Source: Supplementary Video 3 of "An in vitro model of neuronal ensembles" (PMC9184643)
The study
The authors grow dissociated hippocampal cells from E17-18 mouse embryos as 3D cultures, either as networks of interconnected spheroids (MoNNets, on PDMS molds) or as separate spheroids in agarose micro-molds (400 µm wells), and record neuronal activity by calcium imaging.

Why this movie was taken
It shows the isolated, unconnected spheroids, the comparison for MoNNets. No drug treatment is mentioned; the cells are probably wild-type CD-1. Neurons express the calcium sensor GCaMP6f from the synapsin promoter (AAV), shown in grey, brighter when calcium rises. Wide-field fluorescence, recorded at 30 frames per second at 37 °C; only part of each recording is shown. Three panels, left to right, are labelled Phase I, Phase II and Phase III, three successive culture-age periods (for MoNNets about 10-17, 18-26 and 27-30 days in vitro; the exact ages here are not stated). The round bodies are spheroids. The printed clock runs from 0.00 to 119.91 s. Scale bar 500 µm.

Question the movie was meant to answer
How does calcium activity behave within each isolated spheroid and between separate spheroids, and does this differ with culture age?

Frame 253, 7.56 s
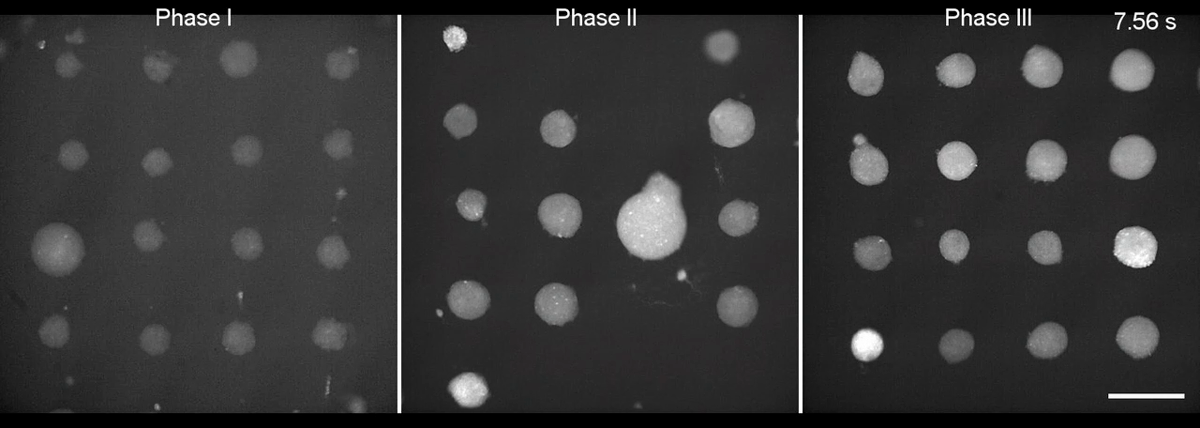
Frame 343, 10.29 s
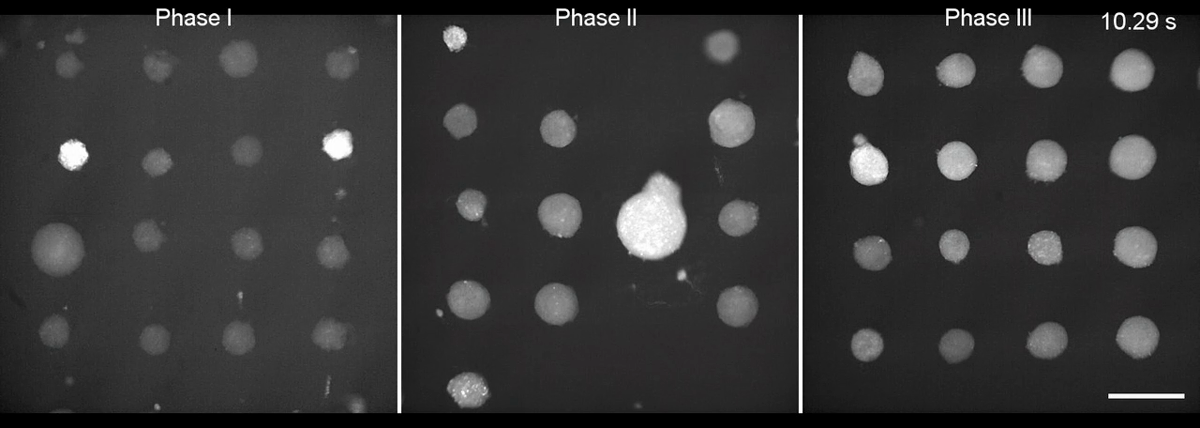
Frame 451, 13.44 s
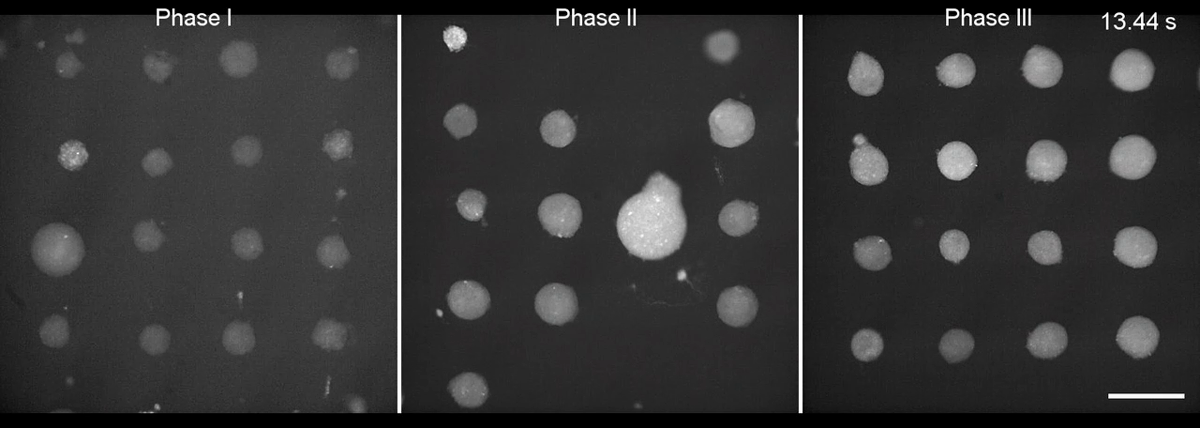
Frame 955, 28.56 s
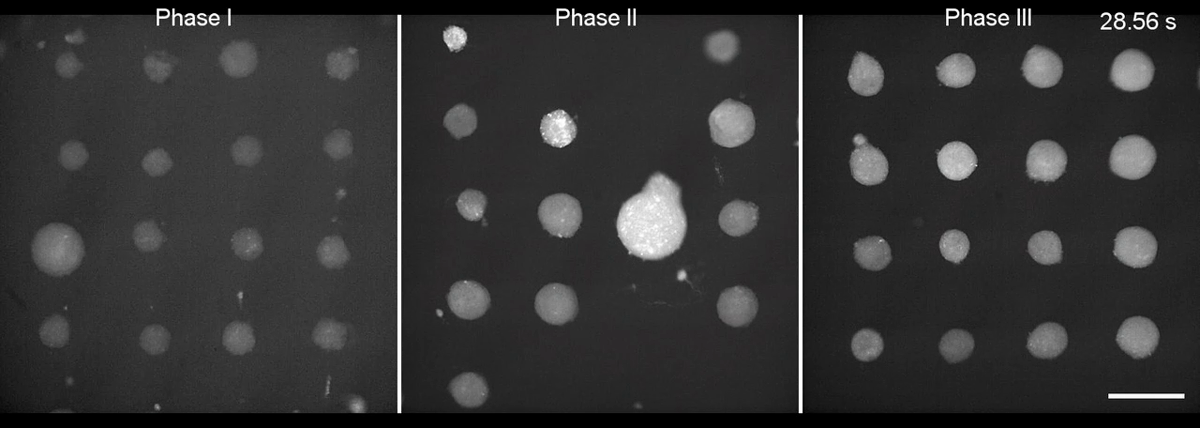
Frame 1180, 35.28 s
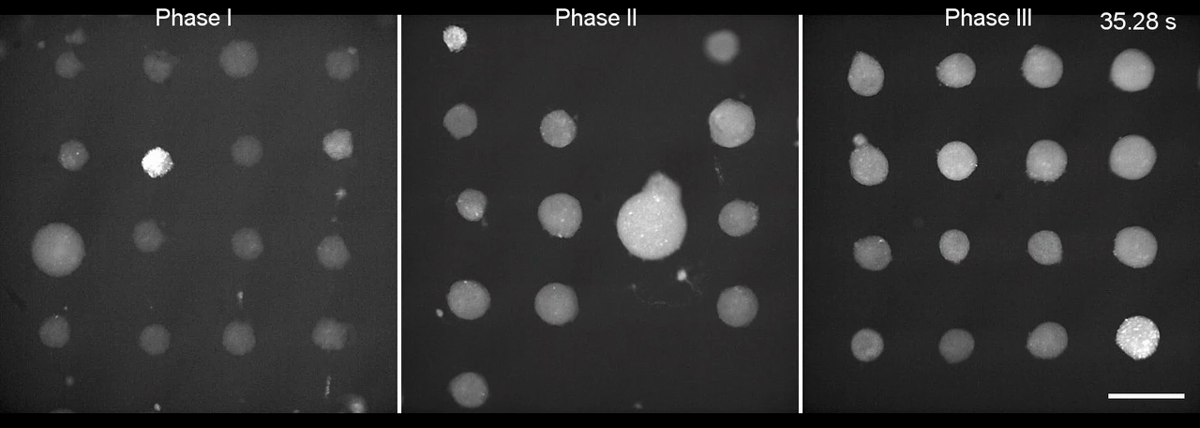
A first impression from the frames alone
Each older network appears to keep its own near-regular burst interval, from about 17 s to about 41 s. The notes stress independent timing but single out only two rhythmic networks. Onsets in the notes and sheets suggest that more are rhythmic. The Phase III lower-left spheroid is bright near 7.5, 48.5 and 89 s (two intervals of about 41 s). The top-right one fires near 20, 41, 61.5, 82 and 101.5 s (about 20 s). The budded one fires near 10, 43, 71 and 104 s (28-33 s), and the right-end second-row one near 23.5, 51, 80 and 105.5 s (25-29 s). In Phase II the fused body repeats every 16-19 s and the small spheroid mostly every 19-20 s. Random triggering would give irregular gaps. Inference: a slow recovery variable (vesicle refilling, slow potassium current, pump current) or pacemaker neurons may set each network's period. The spread of periods at one age would then reflect local composition. Few intervals per spheroid are available, and the clearest cases were picked afterwards.

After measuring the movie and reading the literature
Isolated neuron balls burst at individual, near-regular intervals
In two dishes of older, unconnected balls of mouse hippocampal neurons, all 14 balls (of 29) that fired often enough to test repeated a whole-ball calcium burst at intervals more regular than chance, each at its own pace of about 17 to 50 seconds on the movie clock.

What is untested comes first: there is no drug or perturbation here and only one dish per age, so cause and generality are open.

An isolated spheroid is a small closed network, so its burst timing reports how that network recovers. I traced all 45 bodies in Video 3. Older spheroids fire brief, stereotyped, whole-body bursts from a flat baseline.

The reader's intervals are right. Top-right repeats at 21.2, 20.6, 20.2, 20.0 s; lower-left at 41.2, 41.2 s; the Phase II fused body at 16.4-18.7 s over six intervals. Fourteen of 29 older bodies gave at least two intervals; all 14 had CV below 0.25, seven below 0.10. Pooled Phase III CV is 0.137, against 0.69-1.14 for Poisson surrogates in the same window and 0.27-0.51 with a dead time of half the interval; none of 3,000 runs was as regular. Intervals belong to their spheroid (ICC 0.83). Phase I is looser (0.41). 'Each network' is too strong: 15 bodies fire too rarely to test.

Video 1 is the same dish and recording. All 51 onsets align, with slope 1.167, so the printed clocks disagree by one sixth; frame-time rounding explains this, and real intervals are probably 11% longer than printed. In the extension 8 of 11 intervals fell within 10% of the earlier mean, three missed by 20-36%, and one rare firer reached CV 0.33. Connected MoNNets look more irregular on a crude measure.

Best explanation, about 65%: an excitable network fires all-or-none, then waits for slow recovery. In Phase III amplitude follows the preceding interval (rho 0.61, n=39), not the following one, and longer bursts go with longer periods (0.80, n=16). Against it, the amplitude rule fails in two of eight trains, including the most regular ones, and in Phase II (0.14, n=10), where the opposite order appears. The Phase II width link (0.72) leans on bodies seen once. Pacemaker cells therefore stay a serious rival. Area does not predict Phase III period. These links were explored after looking.

The paper uses these recordings to show local synchrony without global coupling; I found no interval analysis, and the Supp. Fig. 1 raster could not be opened. Near-periodic bursting is known in 2D cultures and rhythmic human spheroids; isolated 2D clusters had long-tailed intervals, with rate and width rising together. This is a new case of a known kind. What remains new is sister spheroids with different periods and the period-duration scaling, testable in full five-minute recordings of several dishes.

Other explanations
1. Random triggering with a short refractory period: excluded for the pooled 14 trains (0 of 3,000 surrogates up to dead time 0.6). Long dead time plus random escape remains and is nearly the main model. <3% for the short form.
2. Pacemaker neurons set the period, recovery only sets burst size: not excluded. For: in Phase III amplitude and width do not predict the next interval; the most regular trains lack the amplitude link. Against: period scales with burst width across bodies. About 30%.
3. Shared drive (light, movement, medium): near-coincidences between Phase III bodies 30, null 22-44, and periods differ in one field. About 1%.
4. Picking or short window: reduced by pooling every testable body, same-window surrogates and the longer Video 1; but 15 of 29 bodies remain untested, and slow ones are under-represented.
5. Repeated frames: none among kept frames. The clock scale error is linear and cannot create regularity.

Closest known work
Nearest: PMC3795681 (opened, passages): cortical cultures in bicuculline; model with strong excitability gives almost periodic bursts (CV near 0), weak gives Poisson-like; cultures CV about 0.5. Same: all-or-none events, tens-of-seconds intervals, candidate mechanism. Differs: 2D, drug-treated; here pooled CV 0.13 in undrugged 3D spheroids.
PMC3704913 (opened): cultures fire in 'a strikingly regular collective pattern of nearly periodic bursts'. Same phenomenon, 2D.
PMC3010988 (opened): isolated 2D clusters; long-tailed intervals; rate and width both rise with size. Differs: narrow intervals here; longer bursts go with LOWER rate.
PMC7581002 (opened, passages): rhythmic human cortical spheroids, consistent between wells. Differs: here periods differ several-fold on one dish.
PMC1420316 (opened, passages): regularly spaced fixed-size bursts in some cultures, varying between cultures.
PMC4570815 (opened, passages): vesicle priming rate raises burst frequency.
PMC5808224 (abstract only): adaptation yields periodic network bursts.
Left as new: different near-regular periods in sister 3D spheroids on one dish, and the period-width scaling.

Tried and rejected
Poisson and short-refractory surrogates. Coupling between spheroids: no excess coincidence. Size as period setter in Phase III: no correlation. Burst width or amplitude predicting the next interval in Phase III: absent. Serial interval correlation: -0.17, P=0.36. Video 1 as a replicate: same recording. Phase II r1b's 6.5 s interval is a tail re-crossing; not counted as an interval, body entered at the window length in the width test. Supp. Fig. 1 could not be viewed.

